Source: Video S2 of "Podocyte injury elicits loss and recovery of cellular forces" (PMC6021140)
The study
The authors grow kidney podocytes on a soft, collagen IV-coated optical microcavity and use elastic resonator interference stress microscopy (ERISM) to map how the cells deform the substrate, a readout of the forces they exert. Puromycin aminonucleoside (PAN) is used as a model of podocyte injury.

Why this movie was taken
It follows LY cells (an immortalised human podocyte line) that were differentiated at 37°C for 12 days, treated with PAN (25 µg/ml in the methods), then washed and returned to fresh differentiation medium without PAN. Left: phase contrast. Right: ERISM displacement map of the same field, without fluorescent markers; colour gives vertical substrate displacement from -1000 nm (black) through 0 (orange) to +1000 nm (white); negative values presumably mean the substrate is pushed down. Black margins on the left contain no image. One frame every 30 min; the printed clock runs from 0.0 to 24.5 h, presumably counted from about the washout. Scale bar 50 µm.

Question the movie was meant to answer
After PAN is removed, what happens over about a day to the cell's shape and position and to the substrate displacement beneath and around it?

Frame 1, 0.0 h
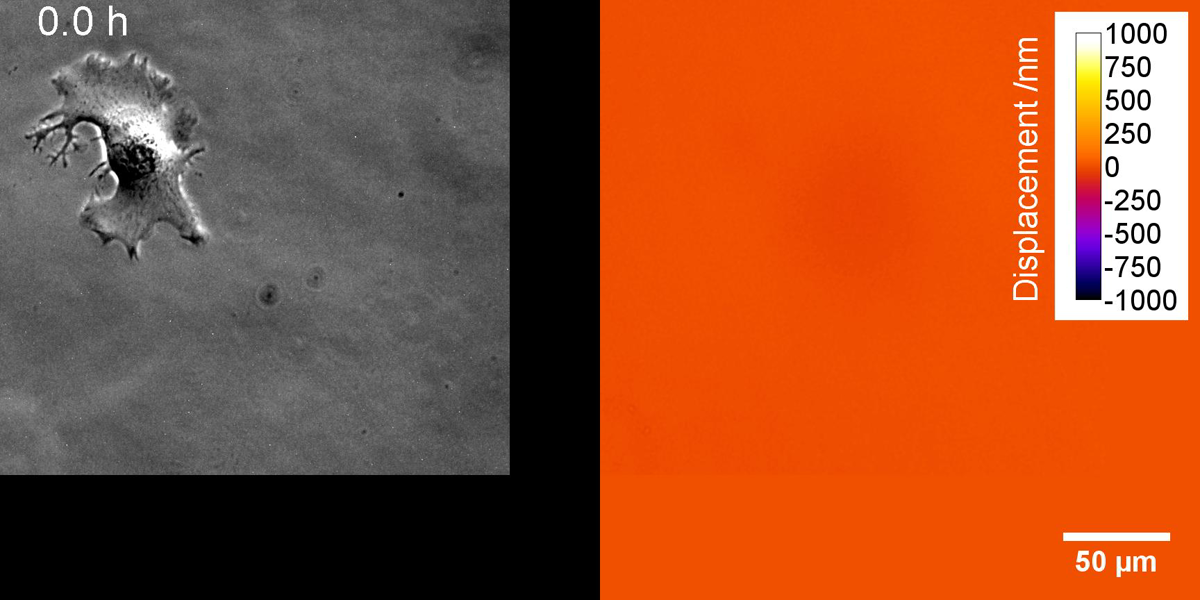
A single human podocyte sits on a soft, collagen IV-coated microcavity, in place of the glomerular basement membrane it would normally grip. In the kidney, podocytes wrap capillaries with interdigitating foot processes and hold on against filtration pressure. They do this through actomyosin linked to collagen and laminin by integrin adhesions. PAN injures podocytes: in other human cultures most treated cells lost their stress fibres (PMC9296604), and in animals foot processes efface. Here the drug has been washed out, so the movie asks whether the cell regains shape and force. In ERISM, a contracting podocyte indents the substrate beneath its body and lifts it near its periphery (PMC12159891).

At the start the podocyte is still attached and spread over roughly 100 µm, so injury has not detached it. Its margin is scalloped into spikes, with thin branched processes on one side of the thick cell body; these could be retraction fibres left by a withdrawing edge or real protrusions, which one frame cannot settle. Mechanically it is nearly silent: only a dip of about 10 nm lies under the body, with no pattern matching the cell outline. A broader depression, about 30 nm deep, lies beside the cell. In the companion PAN-addition movie, apparently of the same field, a compact podocyte indents the substrate by about 900 nm or more during much of the first 6 h, loses nearly all of it by 8 h, and moves off leaving such a depression. It is therefore probably a slowly relaxing imprint of earlier contraction, and weak traction after PAN is the likely reading.

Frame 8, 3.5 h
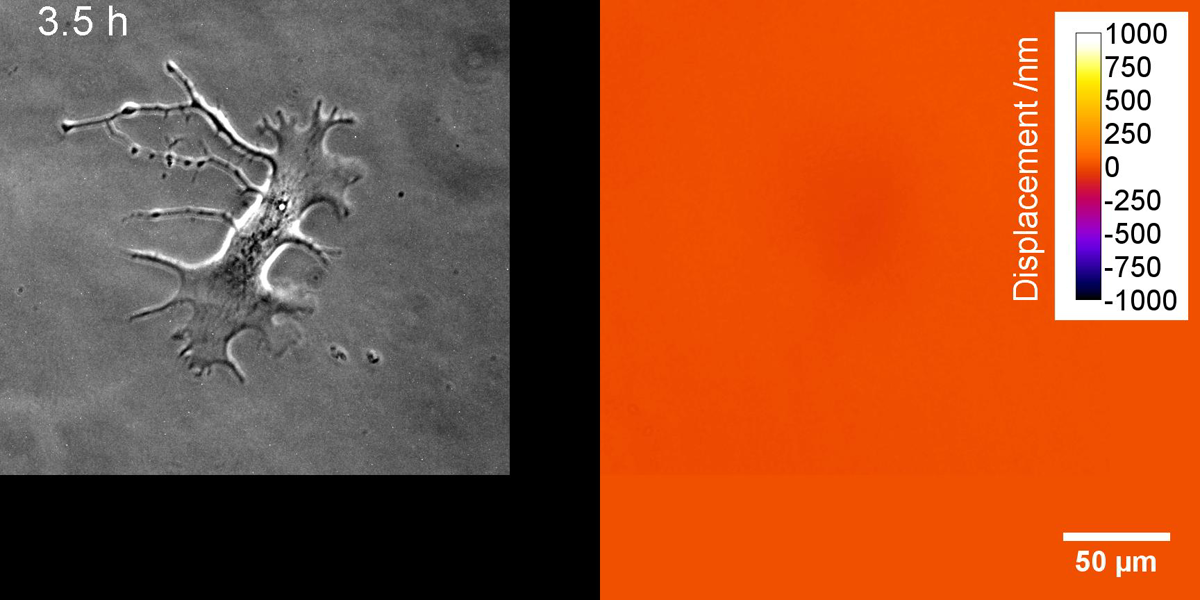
The podocyte is crawling, advancing on one side while its rear lets go reluctantly. Its body moved about 60 µm in 3.5 h, fast for a cell that normally stays put, as broad ruffled lamellae spread ahead, probably driven by actin polymerisation. Behind, the body withdraws faster than the adhesions release. In the later half of the interval the outermost tips stay nearly fixed while their stalks lengthen and thin, and one becomes beaded. That answers the earlier question: most of the trailing processes are retraction fibres, not foot-process-like outgrowth.

Smooth concave arcs between anchored points suggest the cell edge is under tension, so the cell is not force-free. Yet the substrate stays near zero, with no indentations at the fibre tips or front, consistent with weak, short-lived adhesions that favour migration. The broad depression stayed in place as the body moved over it, as an imprint in the substrate should. The small dip under the body, 10–20 nm deep, travelled with the cell and now overlaps the imprint, darkening its core, so the body is pressing down faintly.

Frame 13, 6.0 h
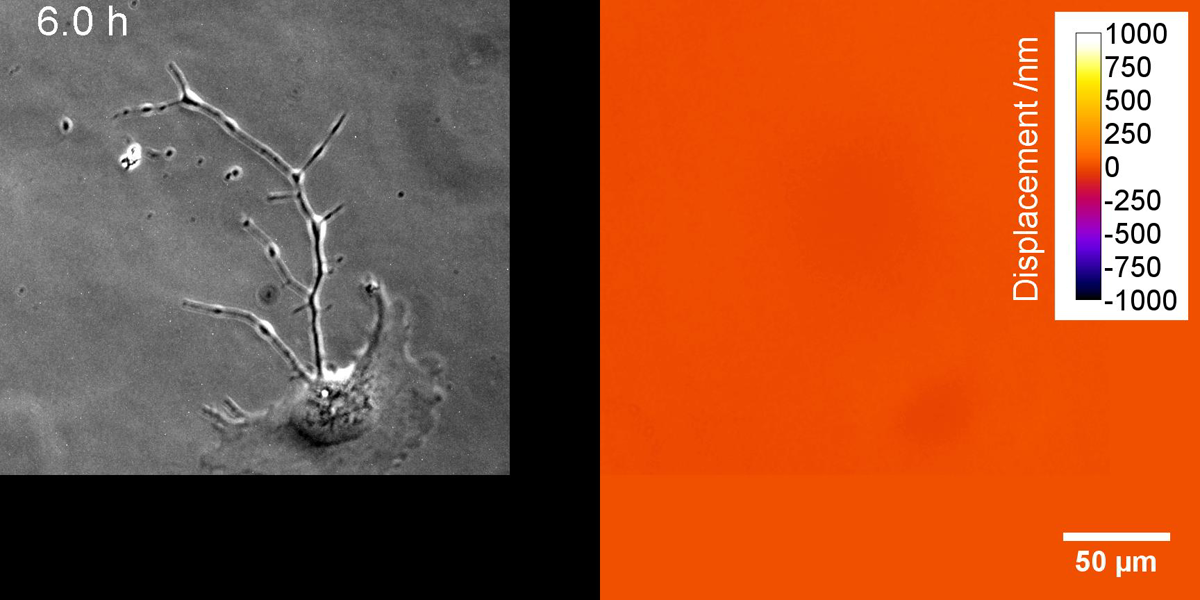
The podocyte has become a polarised crawler, still pressing only faintly on the substrate. Its body travelled about 90 µm, steadily until 5.5 h and then slowing, behind a broad, thin lamella that fanned out ahead, probably driven by branched actin growth. The lamella on the far side collapsed within about an hour into one long trunk, whose side branches mark tips still stuck to collagen IV where the old edge stood. The beaded fibre and a neighbouring tip broke away and left isolated fragments, so the cell sheds membrane where adhesions outlast their connection to the body.

The small dip under the body separates from the old imprint from 4.5 h and keeps following the cell. It is roughly 30 µm wide and only 22–27 nm deep, against an imprint that stays behind and has begun to shallow. Cortical tension across the thick body may press the nucleus down. Uplift is barely detectable, about 10 nm beside one flank and none resolved along the tail, so traction at the margin remains very weak.

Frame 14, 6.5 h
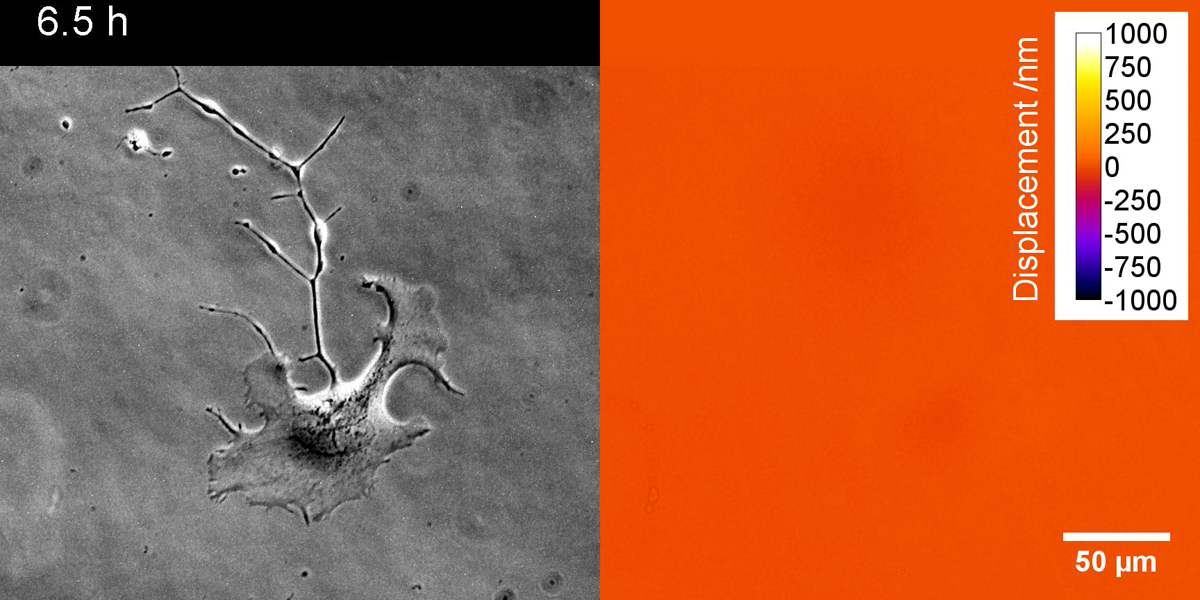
The podocyte's front is losing its single fan shape, while its weak load on the substrate hardly changes. On one flank a smooth, concave bay about 20 µm across has opened where a continuous lamella spread at 6.0 h. It separates two lobes and leaves a pointed tip still stuck to the collagen IV. Local loss of adhesion, followed by contractile edge tension, is the probable cause. Meanwhile, a new lamella about 20 µm wide has grown from the opposite flank, at the base of a trailing fibre, so protrusion is being redistributed rather than shut down. The body advanced only about 5–10 µm. The lowest part of the front was outside the earlier view, so its extent is not evidence of growth.

The dip under the body is slightly shallower, about 21 instead of 27 nm, a change close to the map's noise. Uplift of about 14 nm lies beside the pointed tip on the bay side, hinting that an adhesion there bears a little load. The taut trunk still produces no resolvable displacement.

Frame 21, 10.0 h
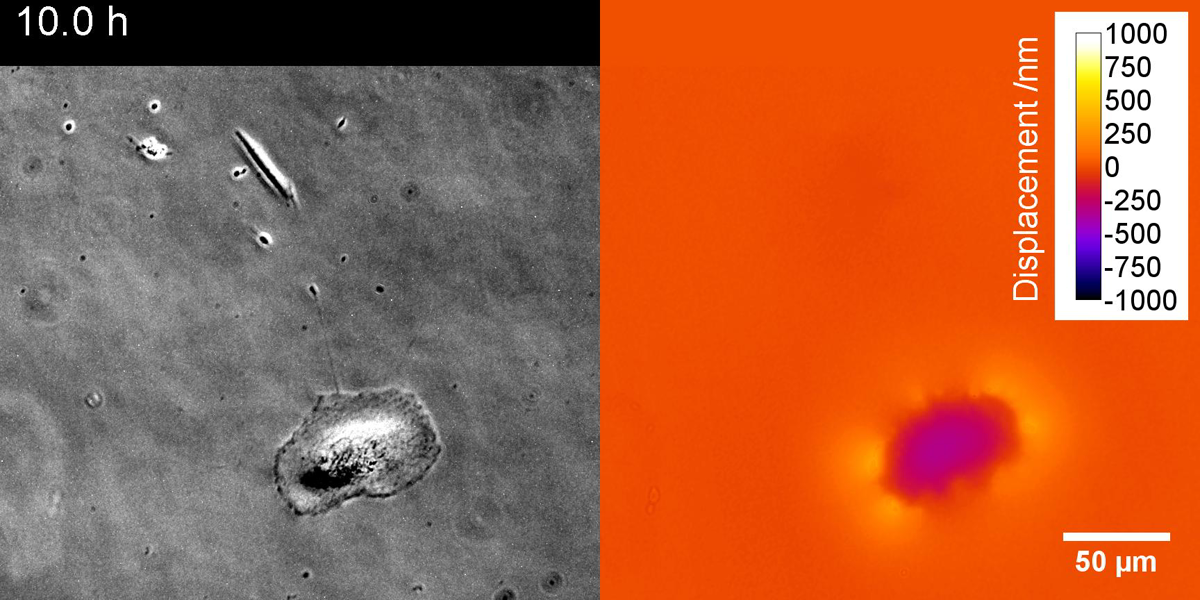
The podocyte has switched from crawling to strong contraction, and it now clearly deforms its substrate. The first sign is at the margin while the cell is still widely spread: patches of uplift grow from about 20 nm at 8.0 h to 30 nm at 8.5 h and 70 nm at 9.0 h, at opposite ends of the footprint. Meanwhile the flank lobe collapsed into a trunk, lamella refilled the gaps, and by 8.5 h the main tail had broken off. The cell then shortened from about 110 to 80 µm between 9.0 and 9.5 h, with the indentation reaching about 95 nm. It deepened to roughly 330 nm by 10.0 h with no further shortening, ringed by uplift, so most of the force rise followed the shape change although pulling at the margin began before it.

Uplift at the margin with indentation beneath is what a contractile cell pulling on peripheral adhesions produces. Myosin II activation with reinforced integrin adhesions is probable, but neither is labelled. Migration has almost stopped, fitting firmer anchorage. The severed tail halves in length between 9.0 and 10.0 h without clear displacement. The slight easing at 6.5 h was transient, since the dip returned by 7.0 h.

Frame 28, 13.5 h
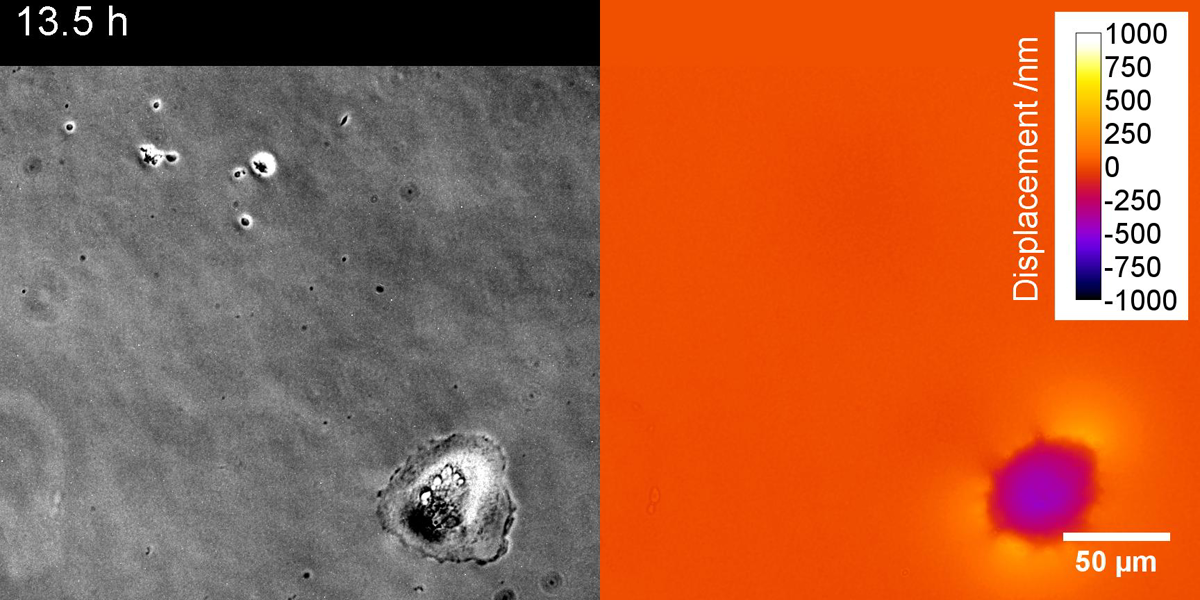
The podocyte now crawls while keeping its grip: it moved about 50 µm in 3.5 h and carried the indentation along, so strong contraction stalled migration only briefly. At 11.0 h its rear is a straight, taut edge between two anchored corners, and the thin tether is gone. It then moves on as a compact cell about 65 µm across. New adhesions probably form and bear load as old ones release.

Force rises, but unevenly. The indentation deepens to roughly 450–550 nm by 11–12 h and reaches about 740 nm at 13.0 h, with stronger uplift at two opposite ends, then returns to roughly 450 nm as the margin smooths. The footprint hardly changes in area at the 13.0 h peak, so a transient actomyosin contraction is more likely than simple concentration of load.

The severed tail also pulls: at 11.0 h it dents the substrate by about 140 nm between two small uplifts. It has rounded up by 11.5 h with a dent still near 100 nm, and the signal is gone by 12.0 h. Local contractile machinery can therefore probably work without the cell body. Bright vacuole-like bodies accumulate from 12.5 h, possibly swollen endosomes or residual injury.

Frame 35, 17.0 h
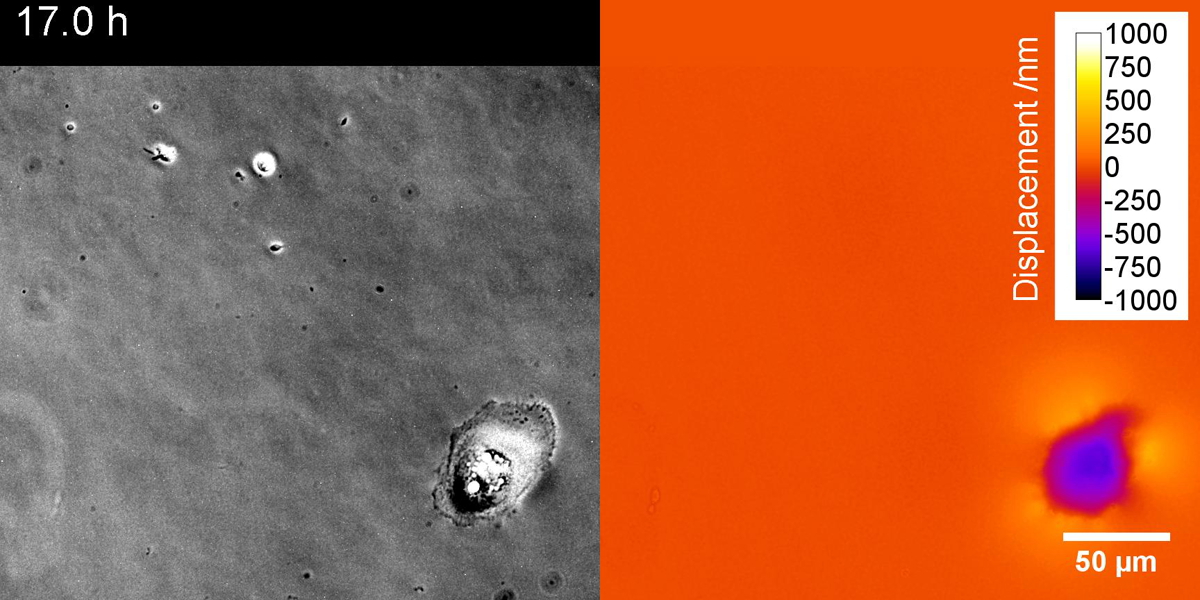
The podocyte contracts in a second, stronger pulse, then relaxes, spreads again and repeatedly changes direction. At 14.5 h it draws in to about 60 µm with a ragged margin, and the indentation reaches roughly 950 nm, with its brightest uplift at opposite edges. By 15.0 h new lamellae have spread and the indentation has fallen to just under 400 nm. A brief burst of myosin II activity is probable, perhaps from RhoA signalling, though partial adhesion release could also drop the load. With the peak at 13.0 h, this makes two pulses, too few to call a rhythm.

Force recovers quickly, to roughly 600–640 nm already at 15.5 h, and holds there to 17.0 h, above the 13.5 h level. The cell's long axis swings round as one lamella withdraws and another grows, and the indentation and uplift turn with it, so load-bearing adhesions are probably being rebuilt at each new end. Net travel slows to about 25–30 µm, partly because the body turns. The vacuole-like bodies persist, so the cell regains force before they clear.

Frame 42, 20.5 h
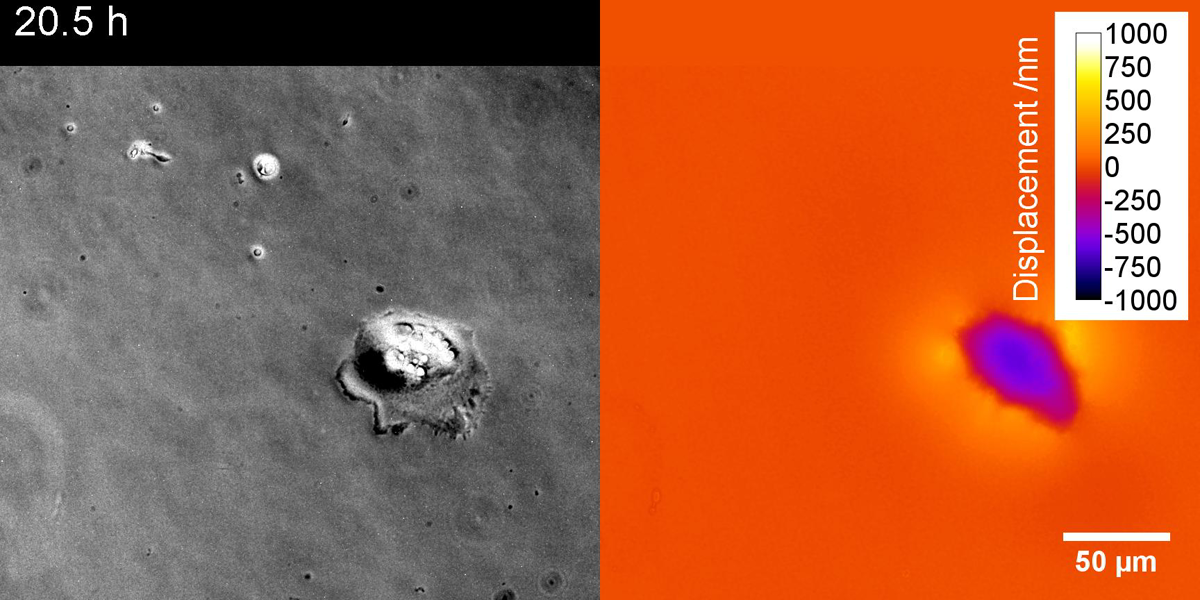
The podocyte doubles back, travelling about 60 µm toward the region it came from while cycling between spreading and contraction. A new lamella appears on that side at 17.5 h, as the indentation deepens to roughly 750 nm. The lamella widens into a fan by 19.5 h, with a straight, taut rear edge and short retraction fibres opposite. As the cell spreads, the indentation becomes shallower, about 310–420 nm from 18.5 to 19.5 h.

The fan then collapses within half an hour. At 20.0 h the cell is a narrow ellipse, and the indentation reaches roughly 750 nm. By 20.5 h a ragged lamella has spread from the opposite side, and the indentation is about 600 nm deep but much larger. Front adhesions probably failed under actomyosin tension, letting the edge recoil and Rac-driven protrusion restart elsewhere.

Depth alone is a poor gauge of force, because a smaller footprint concentrates load; ERISM studies use total indented volume instead (PMC12159891). That volume rises from about 320 µm³ at 19.5 h to 500 at 20.0 h and 720 at 20.5 h, so the pull kept growing as the cell respread. With peaks now near 13.0, 14.5, 17.5 and 20.0–20.5 h, contraction is recurrent but irregular. The vacuole-like bodies persist.

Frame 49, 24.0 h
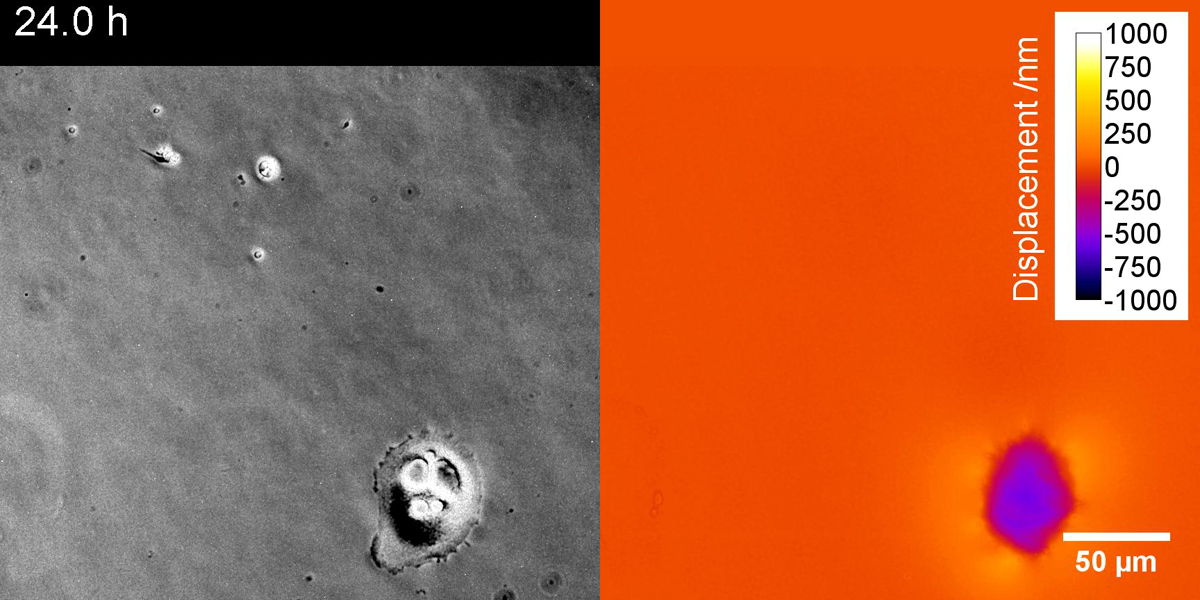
The podocyte reverses again, away from its shed fragments, in a brief burst of polarised crawling: about 40 µm by 21.5 h, then only about 25 µm. At 21.0–21.5 h a smooth crescent lamella leads and the body lies crosswise behind it. As the lamella widens, the indentation jumps from roughly 440 nm to about 950 nm, near the scale limit, with uplift on the two flanks. That resembles crawling fish keratocytes, which pull hardest at two rear corners (PMC8666840). The indented area changes little while its volume nearly doubles, so footprint shrinkage cannot explain the jump; a myosin II surge is probable.

By 22.0 h the crescent has collapsed to a side lobe, yet the load does not collapse with it. The indentation is still about 720 nm, rises again to about 820 nm at 22.5 h with strong uplift at both ends, and stays at 700–770 nm through 23.5 h as the long axis swings toward the travel direction. It then eases to about 570 nm. Short spikes around much of the margin suggest weakened polarity as travel stalls.

The vacuole-like bodies become fewer and larger, some about 10 µm, probably by fusion or swelling. Mechanical recovery therefore coexists with possible lingering injury.

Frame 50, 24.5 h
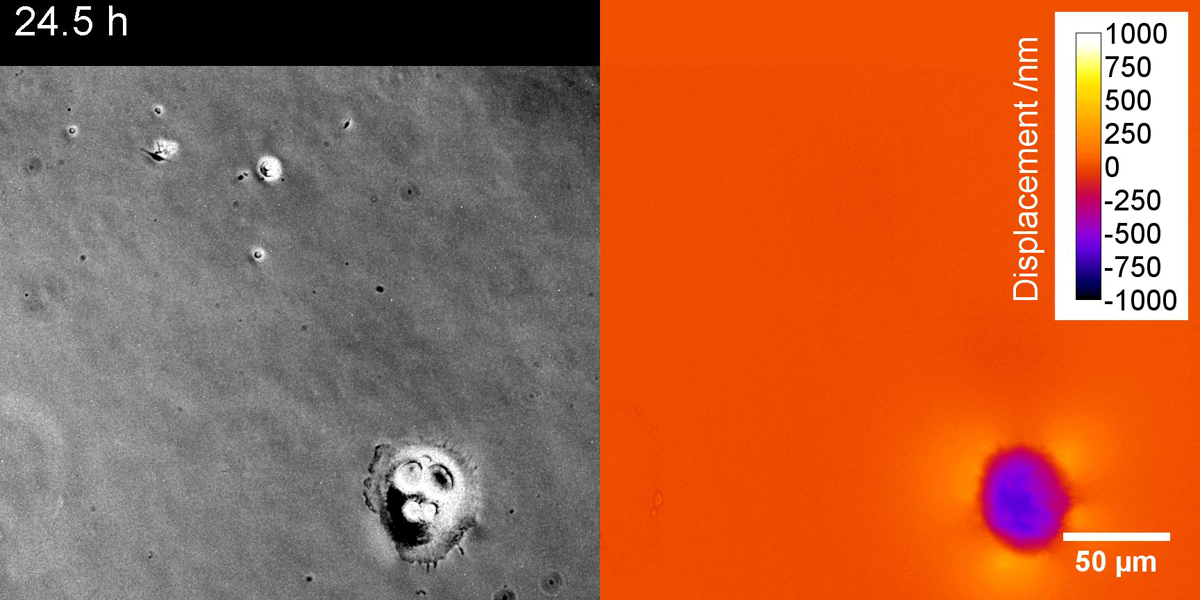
The podocyte ends the movie nearly stationary but still contracted, remodelling its edge while holding a fairly steady load. The lobe trailing at one corner has been drawn in, and a ruffled lamella now spreads from the adjacent flank. The opposite margin has pulled back, leaving short spikes that are probably retraction fibres. The body moves only a few micrometres. As the outline rounds up, the indentation becomes rounder too and deepens slightly, from about 570 to 630 nm, with uplift in several patches around the margin. Peripheral adhesions are therefore probably sharing the pull in several directions, without one dominant axis. The large vacuole-like bodies remain.

Over the day, this cell went from spread, motile and mechanically almost silent to compact and strongly, though irregularly, contractile, while repeatedly changing direction. That fits recovery of actomyosin tension and adhesion after PAN washout. The compact shape is itself part of that return: in the companion PAN-addition movie the podocyte is equally compact at time zero, indents the substrate by nearly 900 nm, and becomes spread and silent only from 6–8 h in the drug. The present indented volume, nearly 700 µm³, is below that starting value of about 860 µm³, and the cell has not settled into a steady state. One cell without a mock-washed control cannot show full recovery.

